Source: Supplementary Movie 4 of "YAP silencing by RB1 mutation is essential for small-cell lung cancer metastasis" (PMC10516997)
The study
Human small-cell lung cancer lines, which grow in suspension and do not adhere to normal culture plates, are squeezed into a thin gap and filmed. The authors alter the transcription co-activator YAP and its regulators and test the effect on cell shape, movement and, in mice, metastasis.

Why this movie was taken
It is the YAP-expressing counterpart of a movie of control H209 cells. The cells are H209 (TP53 and RB1 mutant), probably the stable pool with doxycycline-inducible YAP; the legend does not give the construct or dose. They are confined under PDMS, with the gap set at about 3 µm by beads or pillars (which one is not stated). Single panel, transmitted light, no fluorescent marker visible. The printed clock runs from 00;00;00;00 to 00;10;03;02, most likely hours;minutes;seconds;frames, so about 10 min over 230 frames (about 2.6 s apart). No scale bar. Identified by file order and the transmitted-light image; two files share the caption "Supplementary Movie 4".

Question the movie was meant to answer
What shapes do confined H209 cells expressing YAP take, and do they move, how and how far?

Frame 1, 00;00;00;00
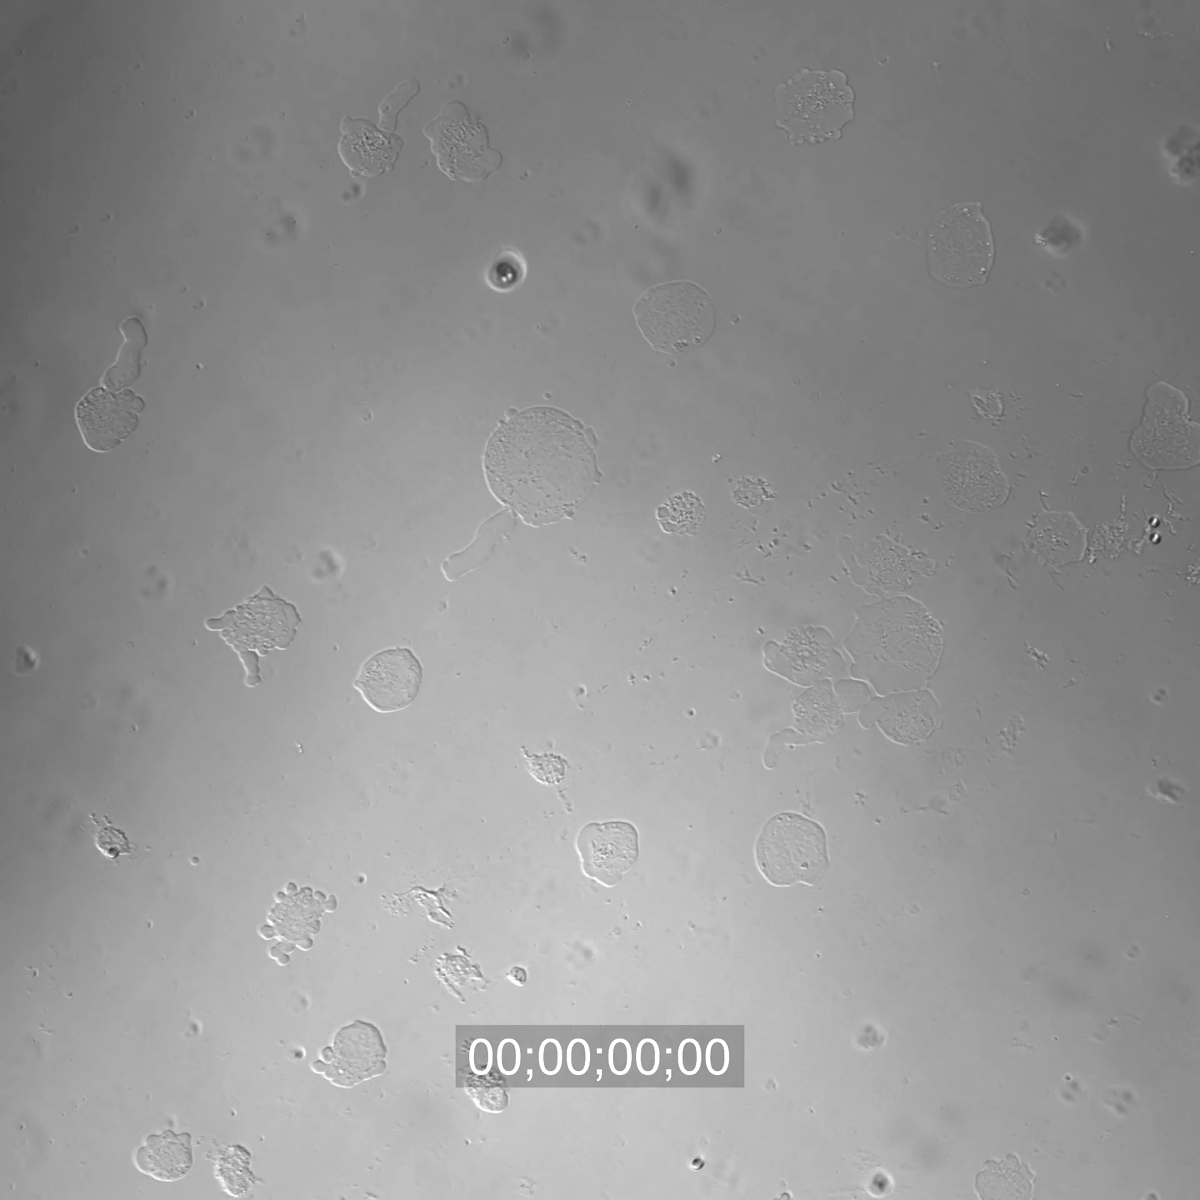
These are human small-cell lung cancer cells that normally float, pressed into a gap of about 3 µm, much thinner than a rounded cell. Under each membrane lies an actomyosin cortex whose tension pressurises the cytoplasm. Where the membrane tears from the cortex, or the cortex itself breaks, cytoplasm pushes out a bleb; a new cortex normally forms beneath it and pulls it back. In other confined, weakly adherent cells, squeezing the nucleus raises myosin II contractility, and one bleb can persist and carry the cell forward by cortical flow and friction against the walls. YAP works mainly through transcription, so any effect here probably reflects cortical or contractile proteins made before squeezing. The movie asks whether YAP-expressing cells choose this leader-bleb mode and actually travel.

The cells are already flattened and have responded differently. Several extend one long, smooth lobe, joined by a narrow neck to a granular body, as expected of a large bleb that excludes most organelles. One is ringed by small round blebs, suggesting cortical failure at many sites without a dominant front. Others are nearly smooth discs, and a few ragged, shrunken remnants look ruptured or dying, probably from compression. A single frame cannot show which lobes are growing, stable or retracting, or whether any cell migrates.

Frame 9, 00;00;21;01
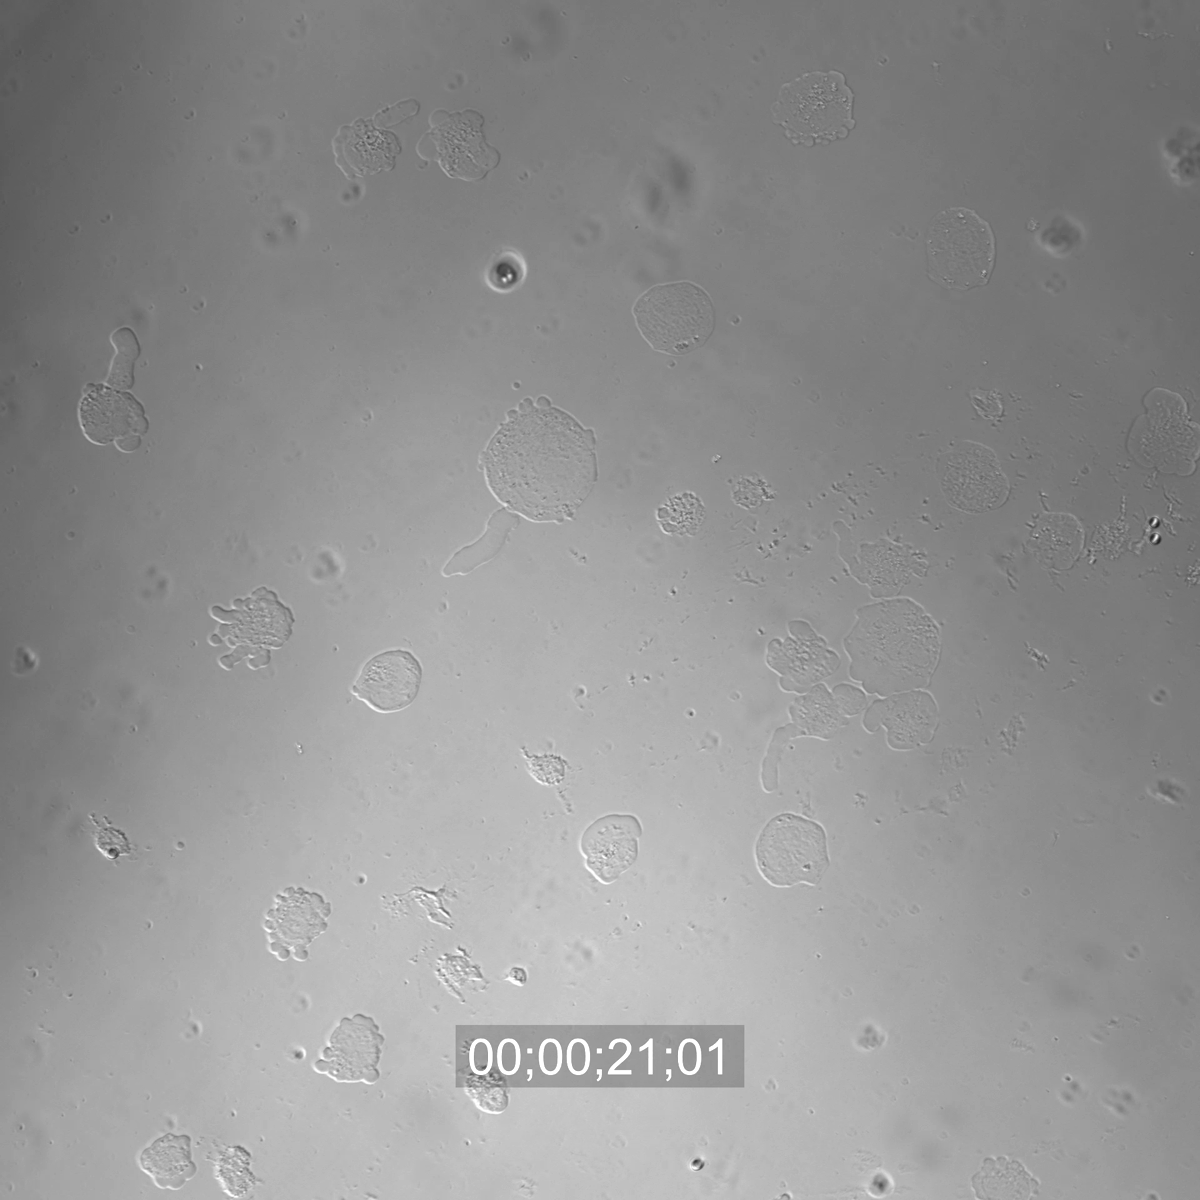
Over these 21 s the living cells remodel their cortex quickly but do not travel: blebs form and withdraw while cell bodies stay within a fraction of their diameter. The cell near the smooth disc at left breaks up its lower spiky arm into several rounded blebs while the other arm survives as a blunt stub, and the cell ringed by blebs pulls its outermost ones closer. Such turnover fits repeated membrane detachment followed by rebuilding of a contractile cortex, though actin and myosin are not visible here.

In one compact cell a clear crescent swells beyond an arc still marking the former edge, probably cytoplasm passing a detached or leaky old cortex that holds organelles back.

The long lobes last longer than the small blebs but behave differently: one in the cluster lengthens, the central giant cell's barely advances, and the far-left cell's shortens slightly as a bleb opens on its opposite side. A stable lobe therefore does not yet mean migration. The ragged remnants stay inert, supporting death or rupture.

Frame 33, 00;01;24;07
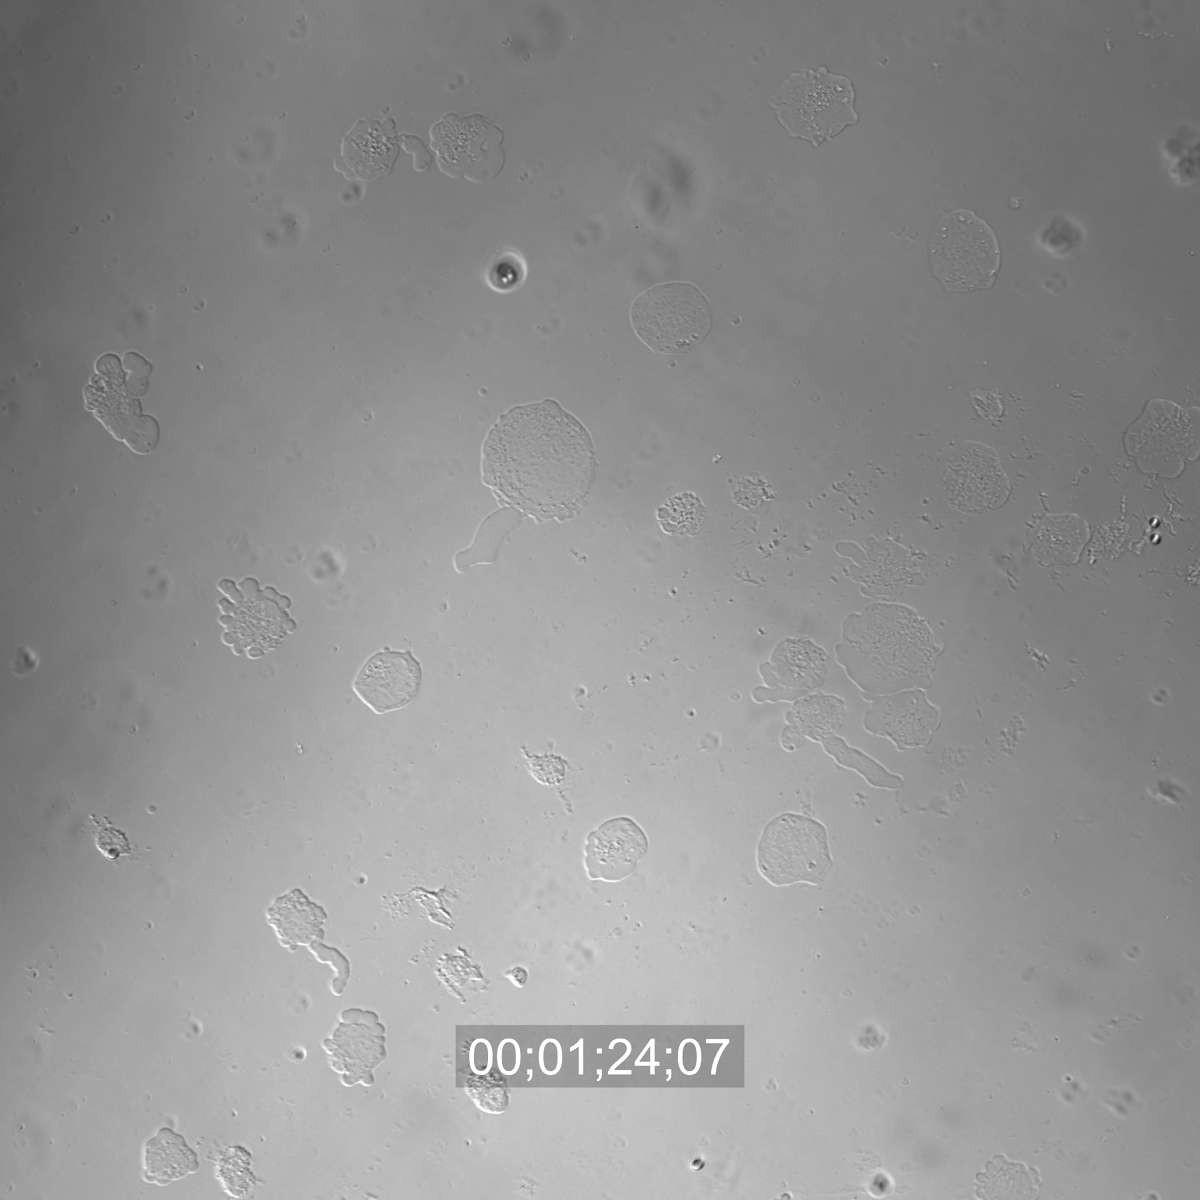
The cells are now redistributing cortical weakness: pressure escapes at one site, then another, and polarity flips without carrying the cell anywhere. The lower-left cell with a full ring of blebs shows this best. Between about 31 and 63 s one bleb outgrows the rest into a lobe roughly as long as the body, while its other blebs shrink to low bumps. One large outlet probably relieves the pressure that fed the others. Extension then stalls and the lobe bends; the body barely shifts.

Long lobes prove less durable than I suggested. The far-left cell's shortens steadily, is down to a rounded stub by about 55 s, and by the end the cell has lobes at opposite ends, while the cluster cell swaps its lobe for one on a different side. The giant cell keeps its lobe without advancing.

In the compact cell, the clear crescent moves round the edge from the upper right to the lower margin and then the left, with granules refilling each site behind it. The old cortical barrier probably dissolves as detachment spreads sideways. Lobes thus form readily, but probably without the sustained flow or grip needed to migrate.

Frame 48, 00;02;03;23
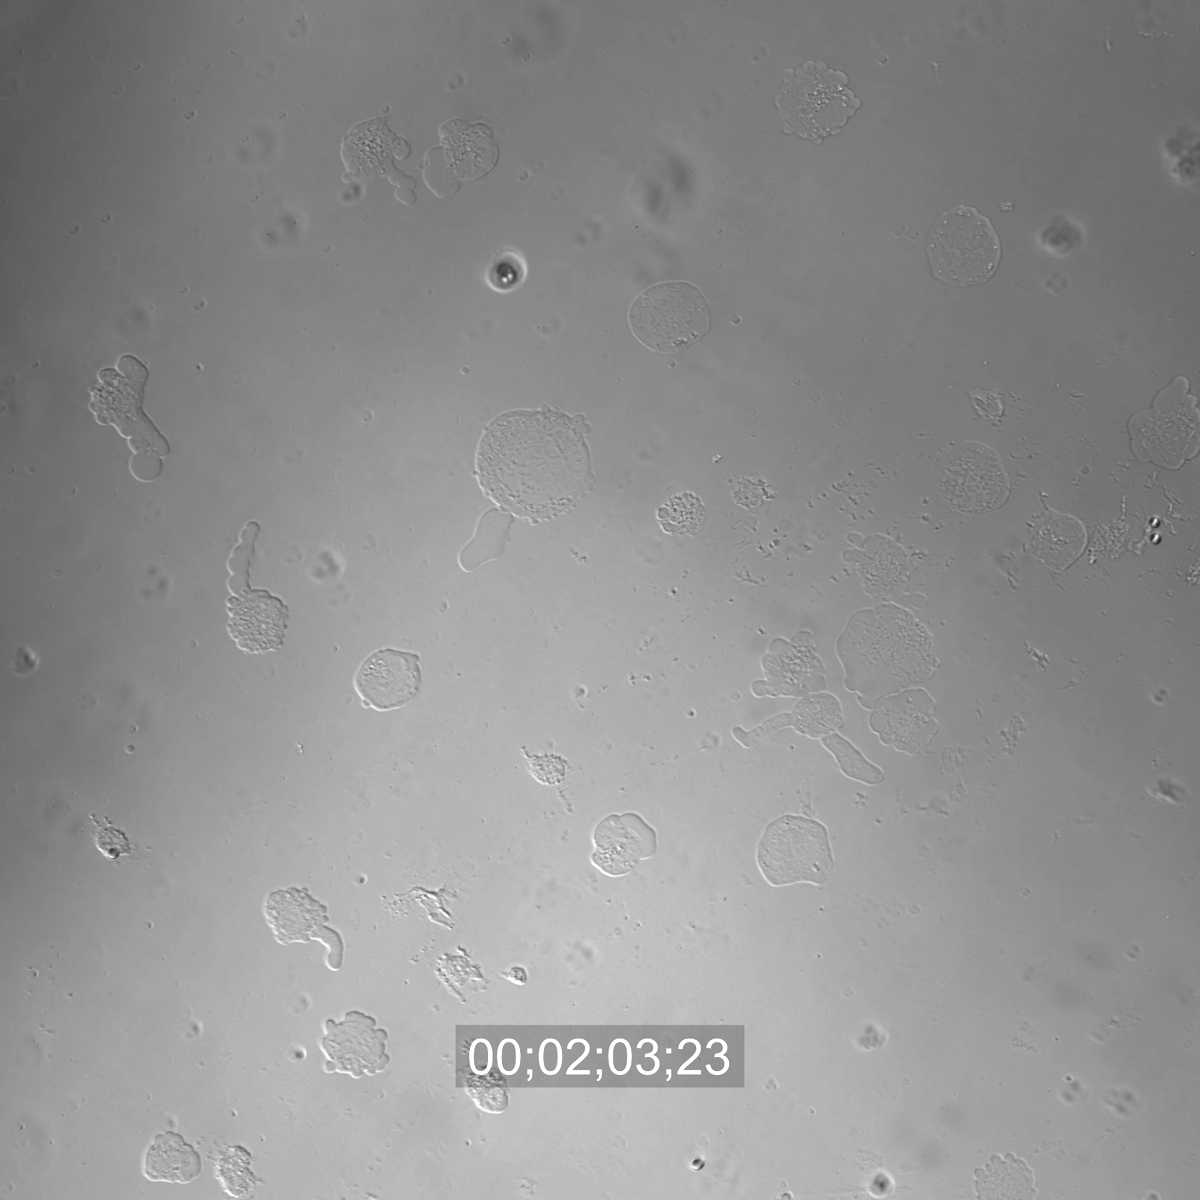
The cells keep concentrating bleb pressure into single outlets, still without clear net travel. The left-hand cell ringed by blebs now repeats what the lower-left one did: from about 89 s one bleb on its upper side outgrows the others, and by 124 s it is a lobe longer than the body is wide, while the remaining blebs flatten. This second example supports a shared pressure supply. The lobe's beaded outline suggests stepwise growth, with new cortex constricting each segment before the tip gives way again. The far-left cell likewise adds a round bleb to the tip of its lengthening lobe.

Elsewhere contraction or backflow gains: the lower-left cell's lobe shortens, and the giant cell's becomes broader. The cluster cell shortens one lobe while extending another on its opposite side, so competing fronts may cancel any net force. In the compact cell, the clear bulge shifts around the upper edge, perhaps because cortical detachment spreads sideways as the membrane reattaches behind it.

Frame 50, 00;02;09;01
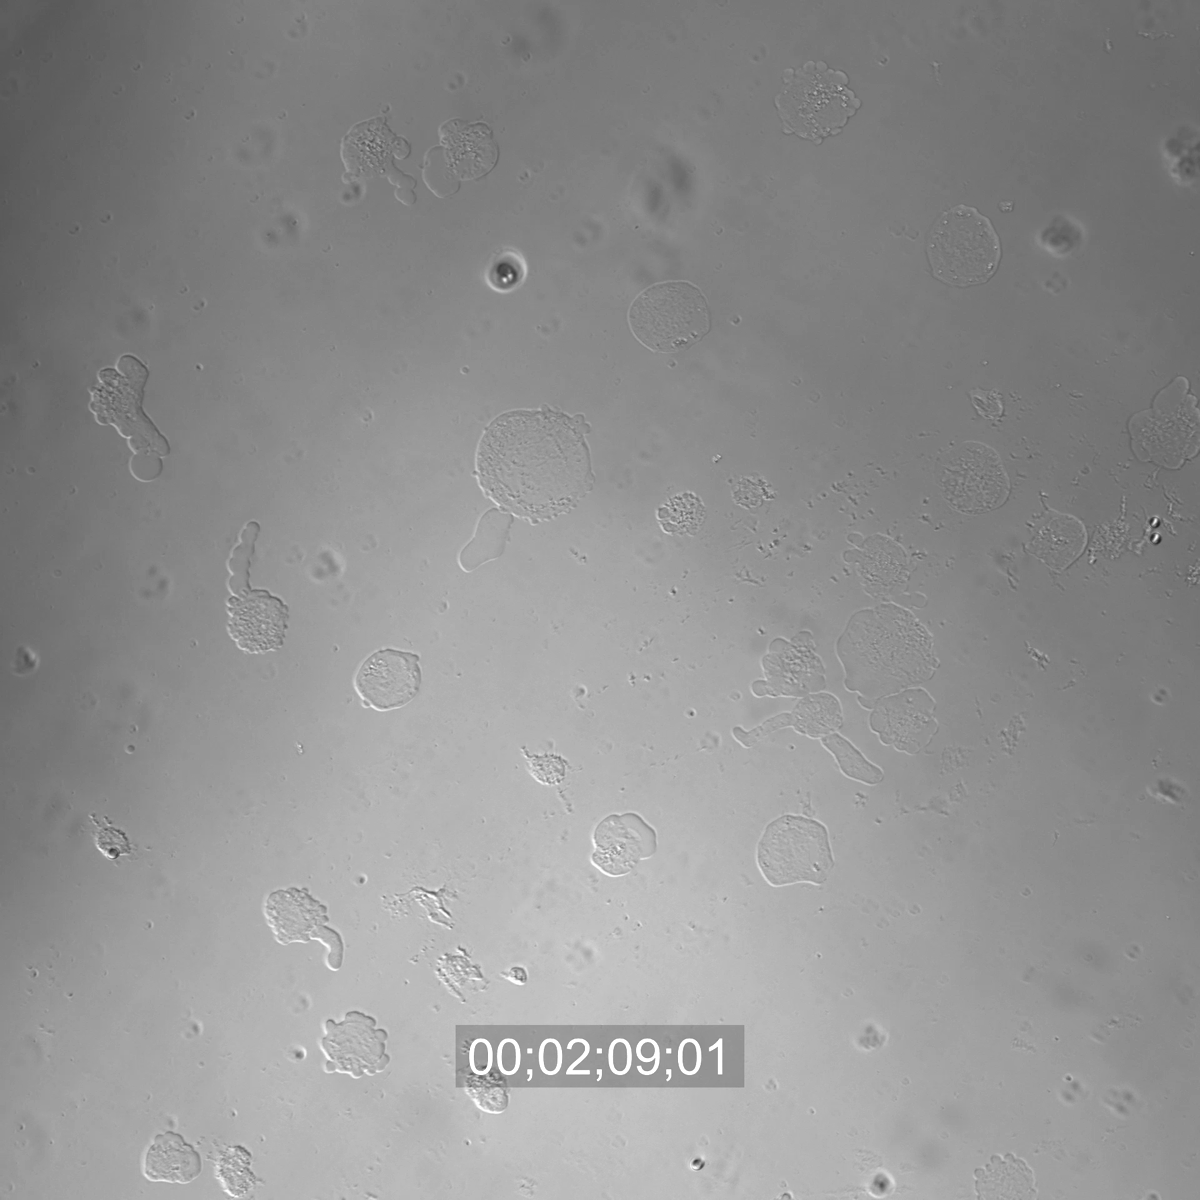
The cells cannot be judged over these 5 s, because the same exposure is simply shown again: every cell, down to its small marginal blebs, and the background grain are unchanged. The left-hand cell's beaded lobe, the round bleb at the far-left cell's lobe tip and the cluster cell's two opposed lobes are therefore the same moment seen twice, not a plateau.

A real pause would have looked different. In other cells a bleb expands for about 10 to 30 s and is then reeled in over 1 to 2 min as a new cortex contracts beneath it (PMC4632591), so unconnected cells at different stages should not all stop together. I would not read this as a loss of contractility or as lobes having become stable, and the interval adds no evidence for or against migration.

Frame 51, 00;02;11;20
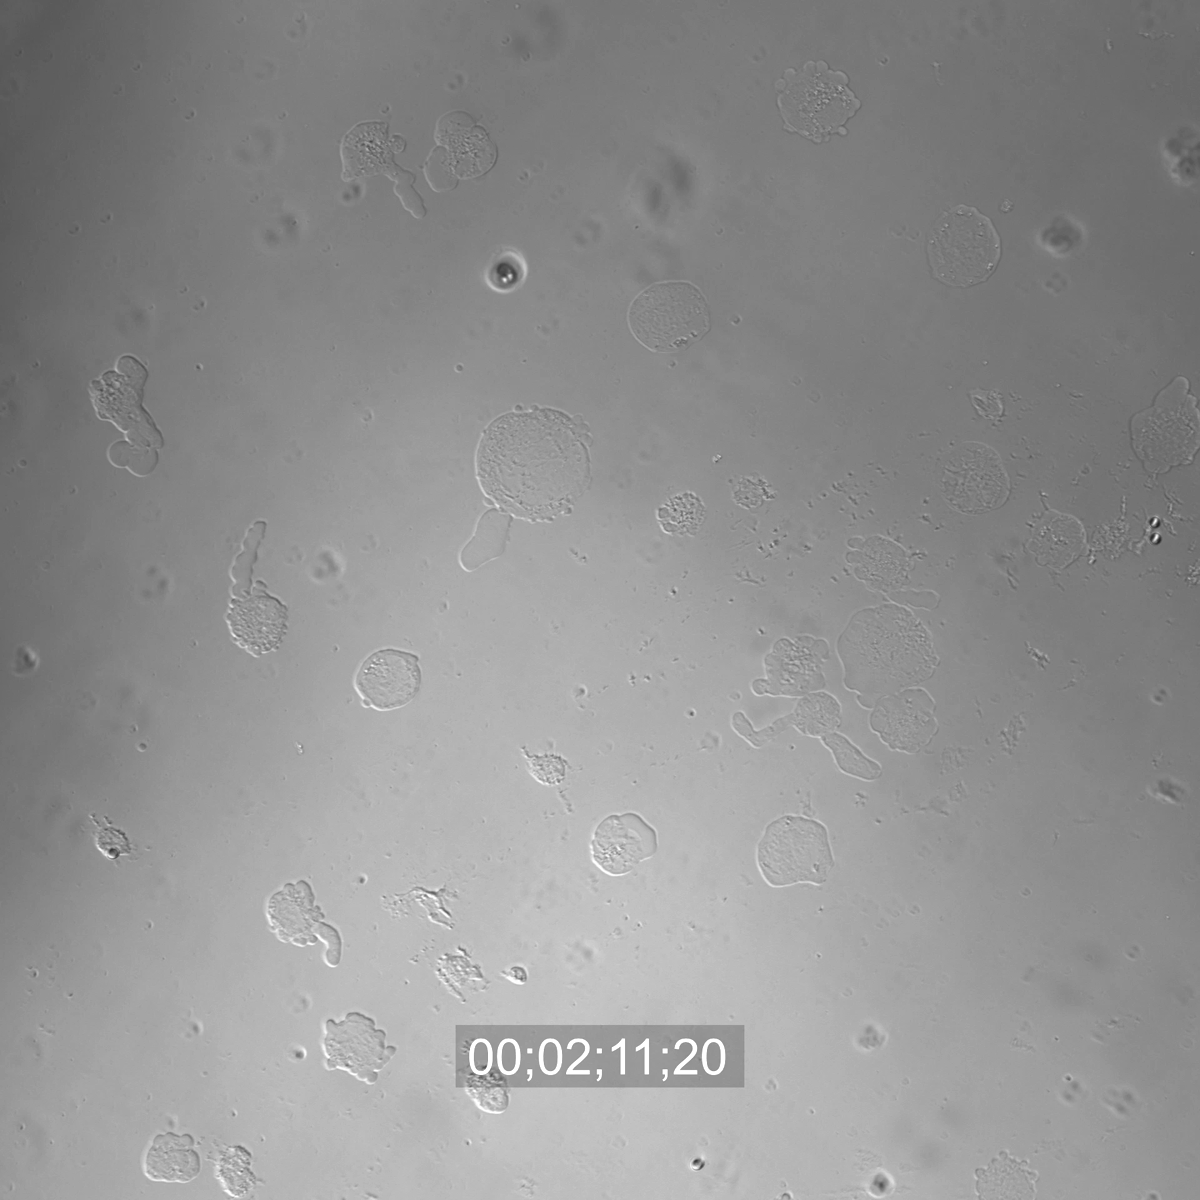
The cells are seen again in a fresh exposure about 8 s after the last one, and all have kept remodelling. The fastest event is in the upper-left cell: a short double bleb on its lower side fills into a narrow, beaded lobe longer than its body is wide, all within this one step. Such speed fits pressure driving cytoplasm through a new cortical breach.

Elsewhere pressure opens secondary outlets without first emptying the existing lobes. The lower-left cell keeps its curved lobe while blebs swell on the opposite side of its body, and the left-hand cell raises a small bleb beside the base of its beaded lobe. One outlet therefore does not always relieve the whole cell, perhaps because new cortex has stiffened the lobe or its narrow neck slows flow. At the far-left cell's lobe tip, a bleb now bulges sideways, so the weak point turns instead of continuing straight ahead.

The compact cell retains its clear bulge while the notched lower margin opposite smooths into the body, consistent with local cortical remodelling. Bodies remain in place: shape changes quickly, but net migration is still not evident.

